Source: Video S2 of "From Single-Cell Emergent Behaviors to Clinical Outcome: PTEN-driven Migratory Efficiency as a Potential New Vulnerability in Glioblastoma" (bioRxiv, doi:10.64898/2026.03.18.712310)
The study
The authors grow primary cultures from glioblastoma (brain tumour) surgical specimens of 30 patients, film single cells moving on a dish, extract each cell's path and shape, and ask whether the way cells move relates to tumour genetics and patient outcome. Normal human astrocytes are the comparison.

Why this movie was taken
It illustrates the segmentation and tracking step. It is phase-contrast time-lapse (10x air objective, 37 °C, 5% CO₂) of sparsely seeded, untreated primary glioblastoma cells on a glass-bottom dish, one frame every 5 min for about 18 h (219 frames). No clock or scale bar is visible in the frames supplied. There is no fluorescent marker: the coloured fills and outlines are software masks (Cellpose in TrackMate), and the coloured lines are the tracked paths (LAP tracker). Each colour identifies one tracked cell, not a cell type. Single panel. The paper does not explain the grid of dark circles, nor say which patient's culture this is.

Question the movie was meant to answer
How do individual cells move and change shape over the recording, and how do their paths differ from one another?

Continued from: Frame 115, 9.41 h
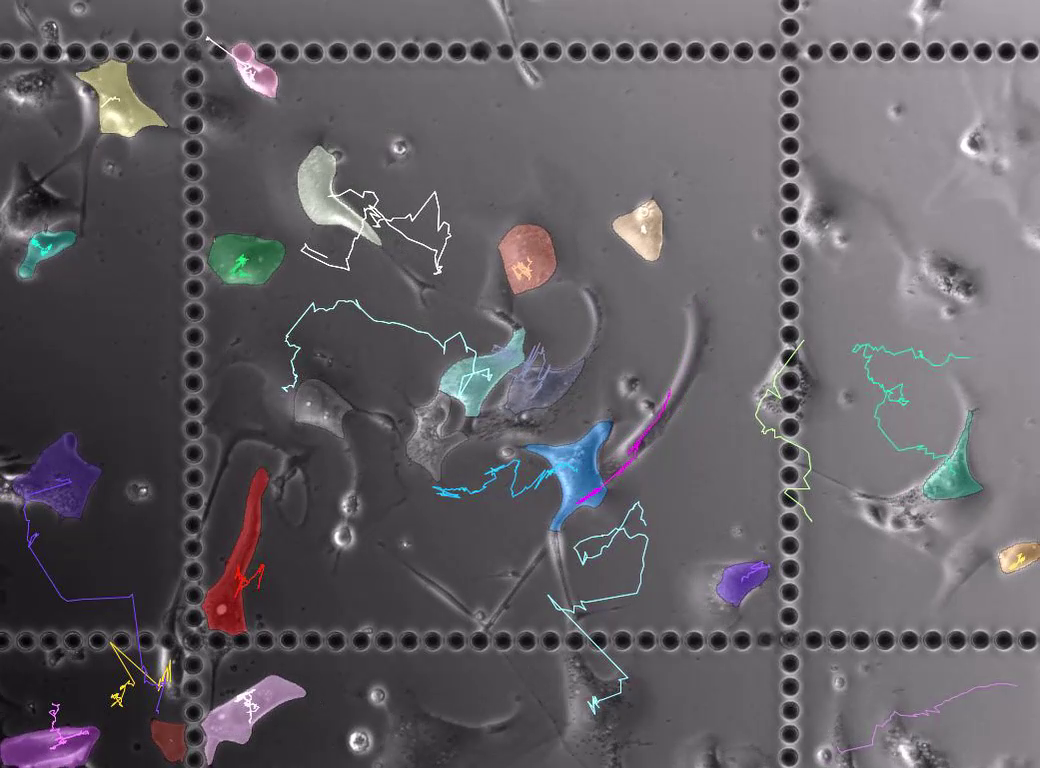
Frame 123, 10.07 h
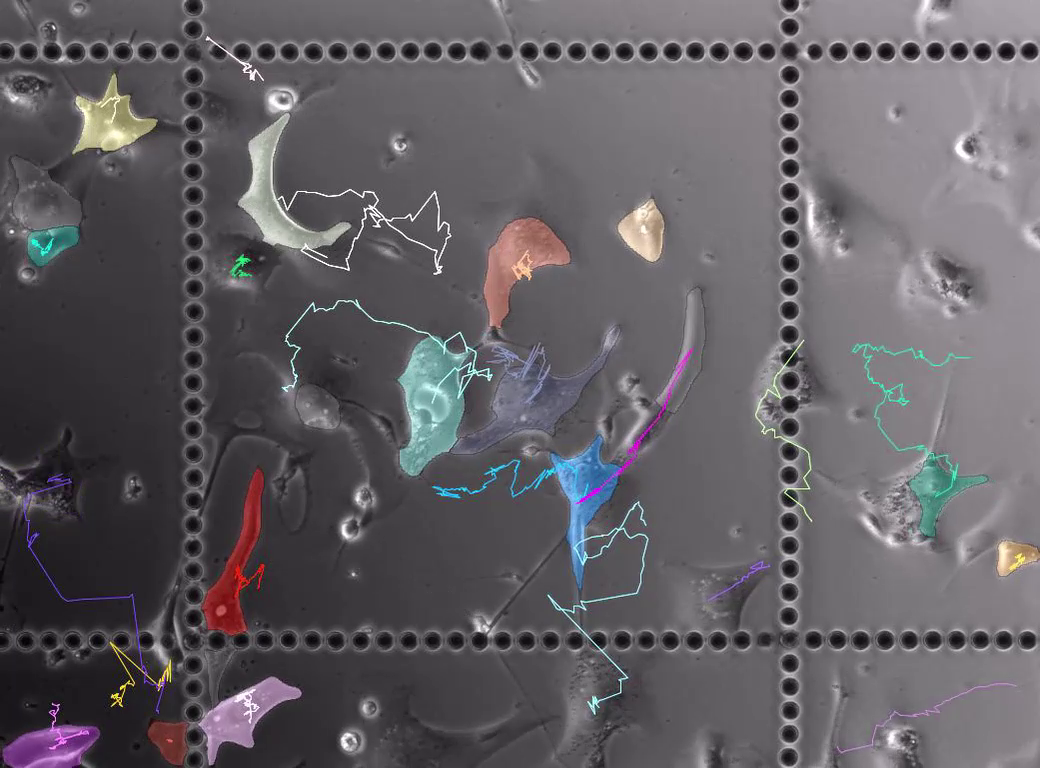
The granular cell has now turned its axis: its bulging flank becomes the front. Its body stretches into a long crescent, convex side away from the group, and by 9.83 h a thin granular sheet extends beyond it, consistent with broad actin protrusion. The old tail thins to a beaded thread that still reaches the rounder cell's stalk, so rear release lags behind. The mask drops out briefly and misses much of the sheet.

The neighbour regathers downward, withdrawing its upper arm by about 10 h, although a fine strand still meets the stalk. Its area gain is mostly mask recovery around its bright ring-shaped inclusion. The three-armed cell pulls in its curved horn after 9.83 h as its body widens, leaving a bright beaded tip.

The branched cell spreads a thin granular sheet away from the central group while a taut strand, partly the former teardrop's tail, holds its other side. The mask follows the strand and misses the sheet, so the apparent narrowing is not a real change of shape. The far-right cell becomes three-pointed above the refractile bodies, while its upward tail remains as a thin process.

Near the top, a small elongated cell rounds into a bright ball by 9.83 h: mitotic entry or detachment, with no division visible.

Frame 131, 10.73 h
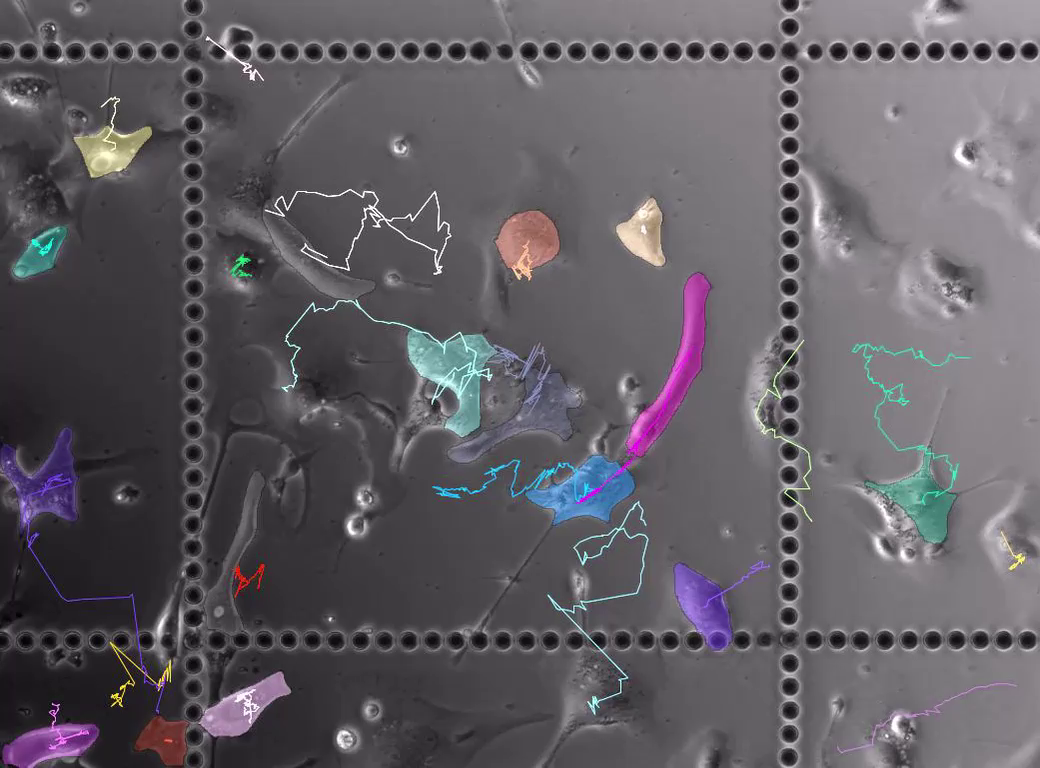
The central cells are now losing links to one another, so shape and tension change more than position. The former teardrop's tail snaps away from the branched cell between about 10.65 and 10.73 h and recoils with a rounded tip, as expected when a strand under tension lets go. The branched cell, freed on that side, spreads into a flat polygon beside the spindle, but keeps its own long, straight process. The three-armed cell pulls in its upper-right arm, leaving a small bright remnant by the end.

The rounder cell's stalk remains attached although the mask shrinks to a circle; what changes is that its tip loses contact with the neighbour. The granular cell's beaded thread lets go of the same stalk at about 10.5 h, finally ending the link to the group. Its upper horn now trails as a long thin process while its lower end stretches.

The neighbour broadens at its top. Its later area loss is segmentation, since granular cytoplasm and a lower tail remain outside the mask.

The far-left cell loses its upper point and advances downward, a clearer axis. The small bright ball shifts away with no daughters visible, favouring loss of adhesion over mitosis.

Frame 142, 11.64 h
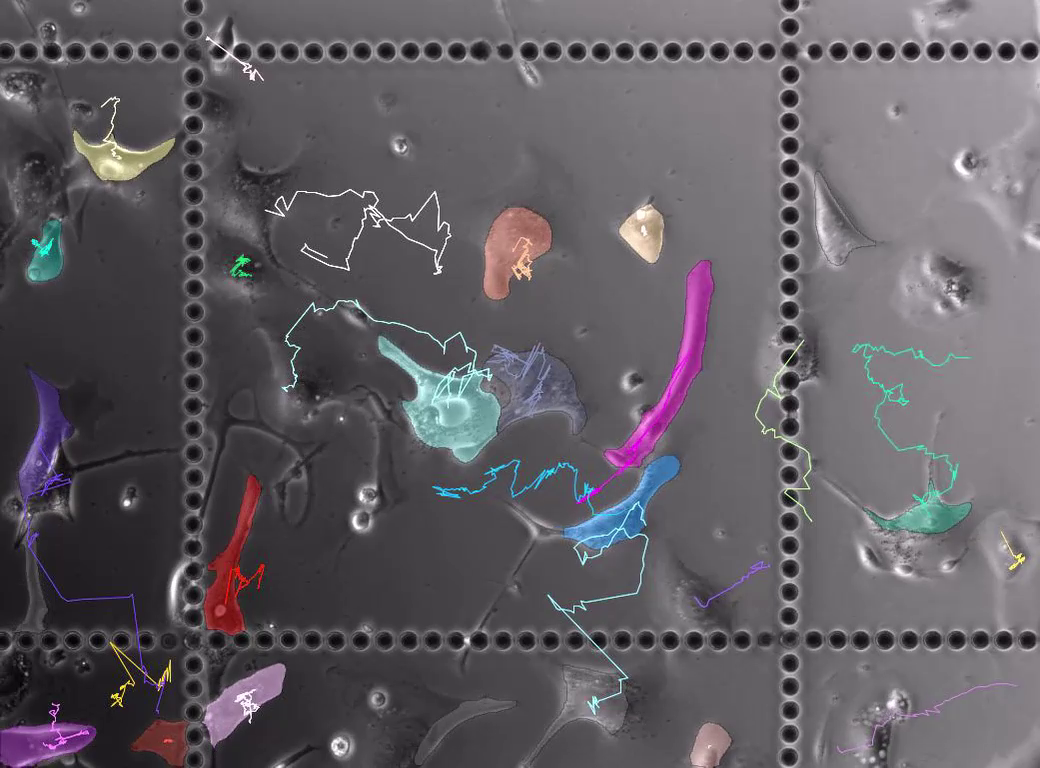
The branched cell now resolves its polarity and slides past the spindle's near end. It narrows from a polygon to a crescent by about 11.2 h, then pushes a blunt lobe up along the spindle while its rear thins to a fork, consistent with new protrusion outpacing rear release. One prong still ends on the long, straight process. As the branched cell shifts, the spindle spreads a small foot at this end, perhaps because contact no longer restrains it.

The neighbour withdraws its lower tail by about 11.5 h and draws out an opposite arm until it meets the granular cell's trailing tail, so the two are bridged again. Its larger area is mostly mask recovery around the bright ring-shaped inclusion and perhaps the three-armed cell's lower arm, whose ownership is unclear. The rounder cell's persistent stalk shortens and thickens as the mask recovers it.

The far-right cell moves downward behind a thin sheet, carrying the refractile bodies along its lower edge; its mask catches only the rear. The granular cell reabsorbs its upper horn and regathers at that end, trailing a thin beaded tail.

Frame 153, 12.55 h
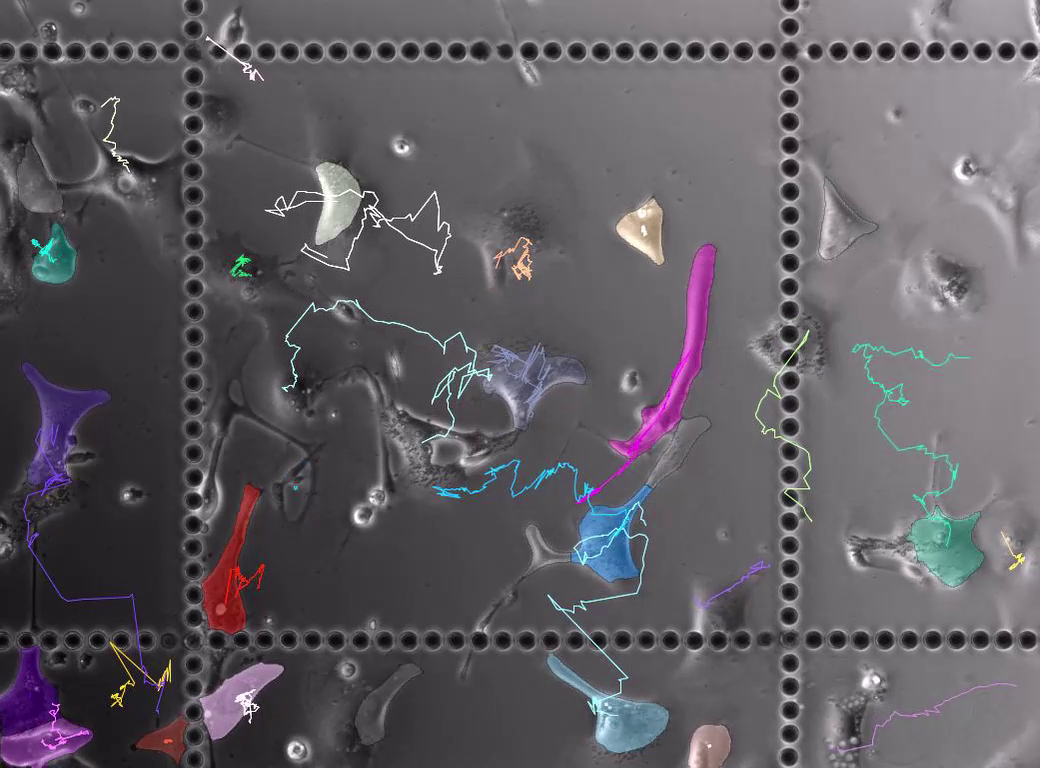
The neighbour now trades its old polarity for a new one, pulling against its contact with the three-armed cell. Its upper-left arm breaks from the granular cell's tail near 12 h and shrinks to a bright tip on a fine thread. The cell meanwhile pushes a granular sheet away from the three-armed cell until it reaches the edge of a large, very flat, unmasked cell. Its body thins to an arch that still seems joined to the three-armed cell, now drawn into a Y. Actin-driven spreading against a persistent adhesion would stretch both. The mask disappears while the neighbour stays attached.

The granular cell reverses towards the group: by 12.55 h it is a crescent, convex side forward, trailing a fine thread. Its earlier repulsion therefore set no lasting direction.

The former teardrop withdraws its lower tail and regains a broad front with one drawn-out rear. The far-right cell releases its side fibre by about 12 h while its upward tail remains, and it stretches sideways between its broad body and the refractile bodies at its lower edge. The branched cell's body slides back, leaving its blunt lobe on a thin stalk; the mask omits that lobe.

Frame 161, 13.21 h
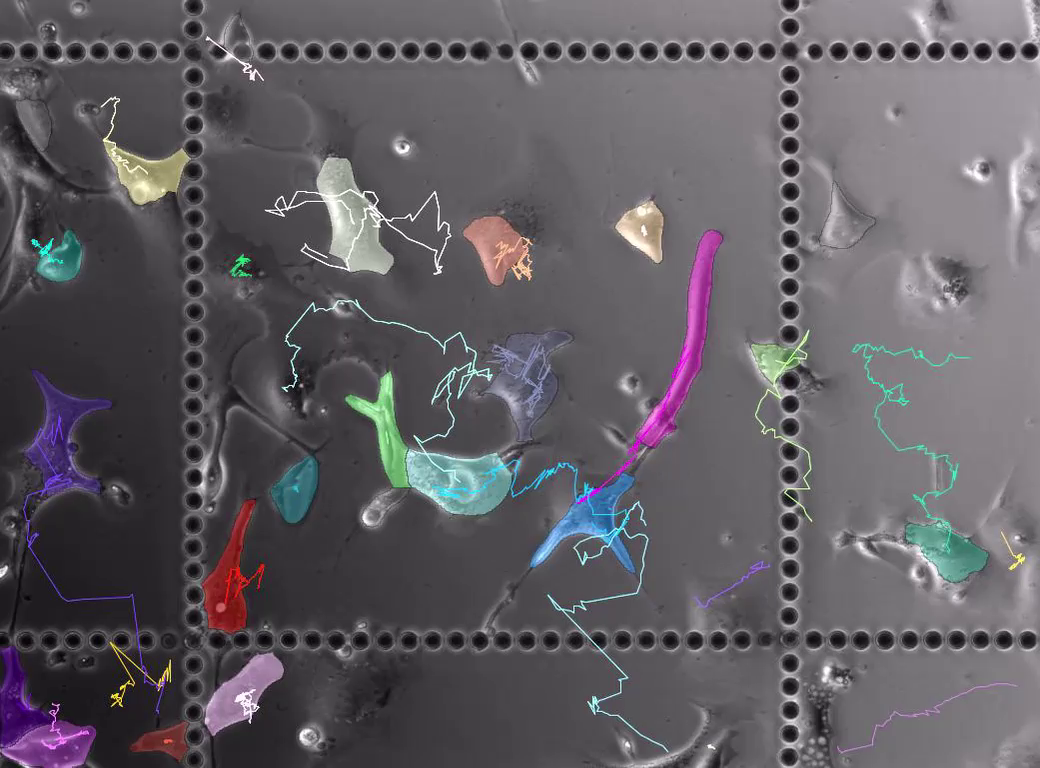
The neighbour settles beneath a taut upper rim without losing its contacts. Its body gathers by about 12.96 h into a half-moon, convex side away from the three-armed cell and still joined to it by a thin bridge. The bright ring inside it remains distinct, so no enclosed gap is closing. Its upper-left arm slides and shortens against the margin of the large flat cell, and the forked object newly outlined there appears to be these two structures crossing: one prong is the neighbour's arm, the other the edge of the flat cell with the shrinking remnant on it. No nucleus is visible in the fork. The flat cell's margin is itself drawing back into a concave arch, probably under tension.

The former teardrop turns polarity into travel: it frees its tail by 12.80 h and moves off as a crescent, consistent with rear release freeing a broad front.

The granular cell widens into a band and extends a foot toward the group, continuing its reversal. The branched cell withdraws its blunt lobe from the spindle and thins into concave-sided arms, suggesting tension between opposed adhesions. The three-armed cell shortens its side horn.

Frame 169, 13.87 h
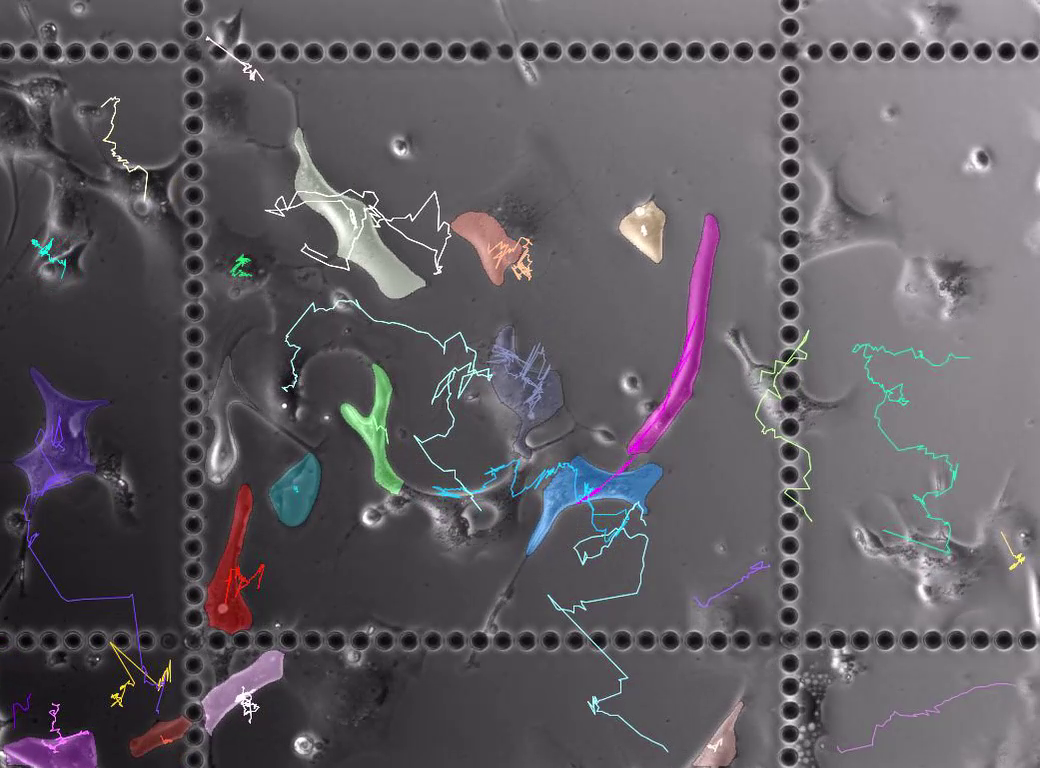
The branched cell breaks its balance of opposed arms: it withdraws the lower-right one by about 13.54 h, then fills out into a broad upper edge beside the spindle's foot, keeping a single long lower-left process. Release of one adhesion probably let spreading consolidate on the other side.

The granular cell stretches diagonally, its foot still advancing toward the group while its opposite end thins into a tail drawn along a fibre, so body extension outpaces rear release.

The neighbour first widens, sending a corner toward the branched cell by 13.46 h, then becomes ruffled with a ragged lower edge by 13.87 h, under a taut upper rim. Its ring-shaped inclusion moves with the body and stays clear throughout. It is still attached after its mask disappears.

The three-armed cell pulls in its upper-right horn and grows a thin side process from its stem. The former teardrop narrows from crescent to pointed wedge at the lower border; its new label is a tracking break. The far-right cell's final sideways track step follows mask loss, not travel.

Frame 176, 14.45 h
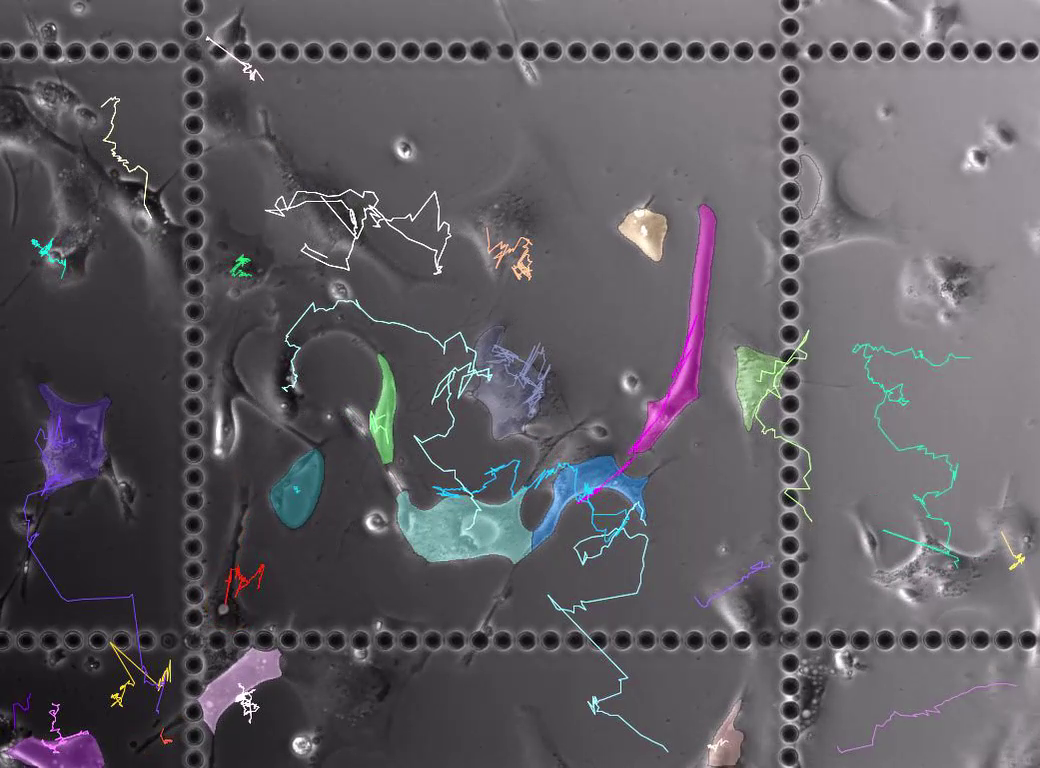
The neighbour now consolidates its ruffled shape into a broad sheet and gains a second contact, this time with the branched cell. Its upper arm, still reaching toward the three-armed cell at 14.04 h, shortens by about 14.2 h as its flank spreads, meeting the branched cell's lower process by 14.28 h. Actin-driven spreading probably replaced a taut rim held between distant adhesions. The long forked process keeps a thin stalk to it; the missing prong at the end is only outside the mask.

The branched cell loses its broad upper edge and bends into an arch around the gap between them, as if pulled from both ends. The three-armed cell widens downward and its stem seems to withdraw, though a sheet of unclear ownership remains there.

Between the spindle and the far-right cell, another cell trades its knobbed horn and trailing process for a triangular spread facing the spindle.

The granular cell's advance on the group ends. Its foot stops at about 14.04 h and narrows to a point by 14.45 h, while the tail at the other end pulls in and the body thickens between them. The mask has disappeared, so the track misses this loss of the front.

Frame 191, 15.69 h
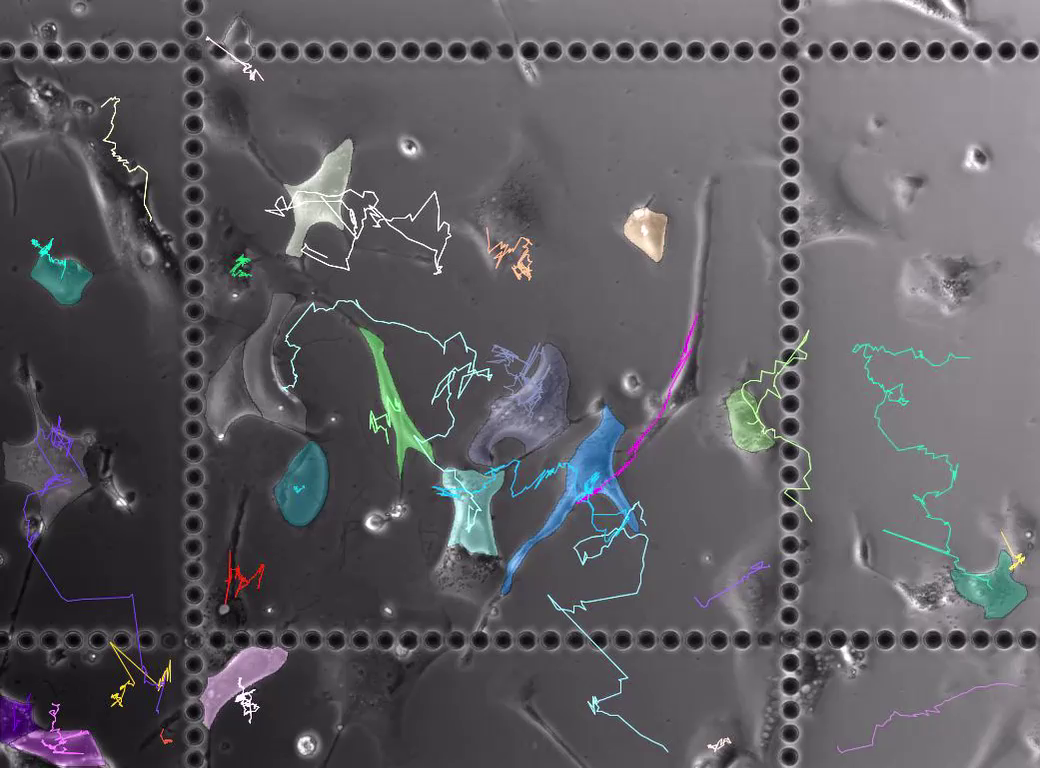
Two cells now replace one front with another. The neighbour's broad sheet fails: soon after 14.7 h it draws back from the three-armed cell, loses its broad junction with the branched cell and collapses into a ruffled, granular body, probably because contraction overcame weakening edge adhesions. From about 15 h it pushes a concave-sided lobe up toward the three-armed cell; the mask omits its dark, granular rear.

The granular cell reverses again. Its foot becomes a long thin tail pointing at the group by 14.7 h, and a broad thin sheet spreads on the opposite side by 15.69 h, so it is now leaving.

The forked object is two strands running side by side and twisting together, continuous with the flat cell's arched margin. The neighbour's shed arm beside it has gone by 15.44 h. At 15.69 h the strands part, one ending at bright debris and the other on the neighbour's new lobe; no nucleus is visible.

The branched cell pushes a lobe upward and keeps a long lower-left process, partly recovered by the mask. The three-armed cell curls a ruffled lobe around a gap. The cell beyond the spindle loses its triangular spread and rounds up, briefly trailing an upper tail. The spindle only loses its mask.

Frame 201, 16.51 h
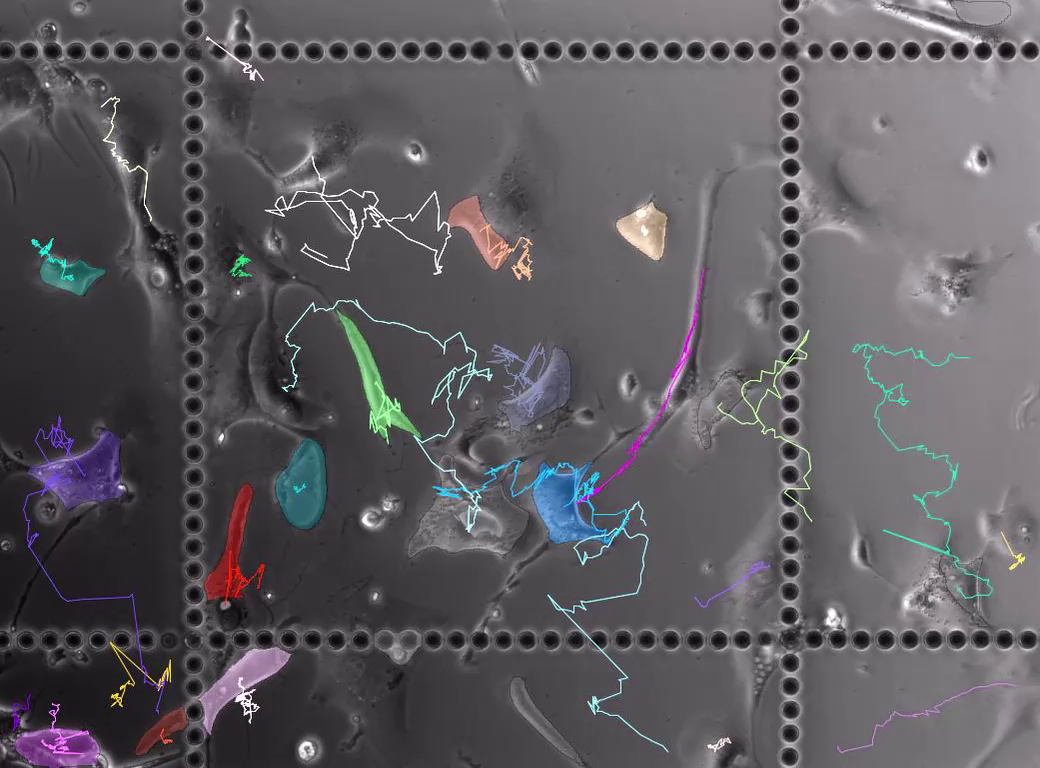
The neighbour reverses again: the dark, granular end I treated as its rear becomes the spreading side. From about 15.94 h that end flattens into a broad sheet, while the lobe facing the three-armed cell narrows and collapses into ruffles by 16.27 h. The lobe was thus a short-lived front. Renewed actin-driven spreading at one end with contraction at the other would produce this flip; the mask vanishes as it happens, so the track misses most of it.

The three-armed cell loses its smooth sheet to ruffles around a persistent gap, and its recovered mask covers only the upper part. The branched cell thins its upper arm by 16.35 h, then compacts; its lower-left process persists outside the mask.

The forked object withdraws its lower prong by about 16.2 h, leaving tiny remnants, and a thin end still holds the neighbour. It stays continuous with the flat cell's arched fibre, so it behaves as a retracting process. The granular cell keeps heading away from the group behind a broad thin sheet and draws in its long tail.

The cell beyond the spindle moves toward it and becomes ragged. The far-right cell loses its smooth sheet too, becoming dark and ruffled, consistent with contraction.

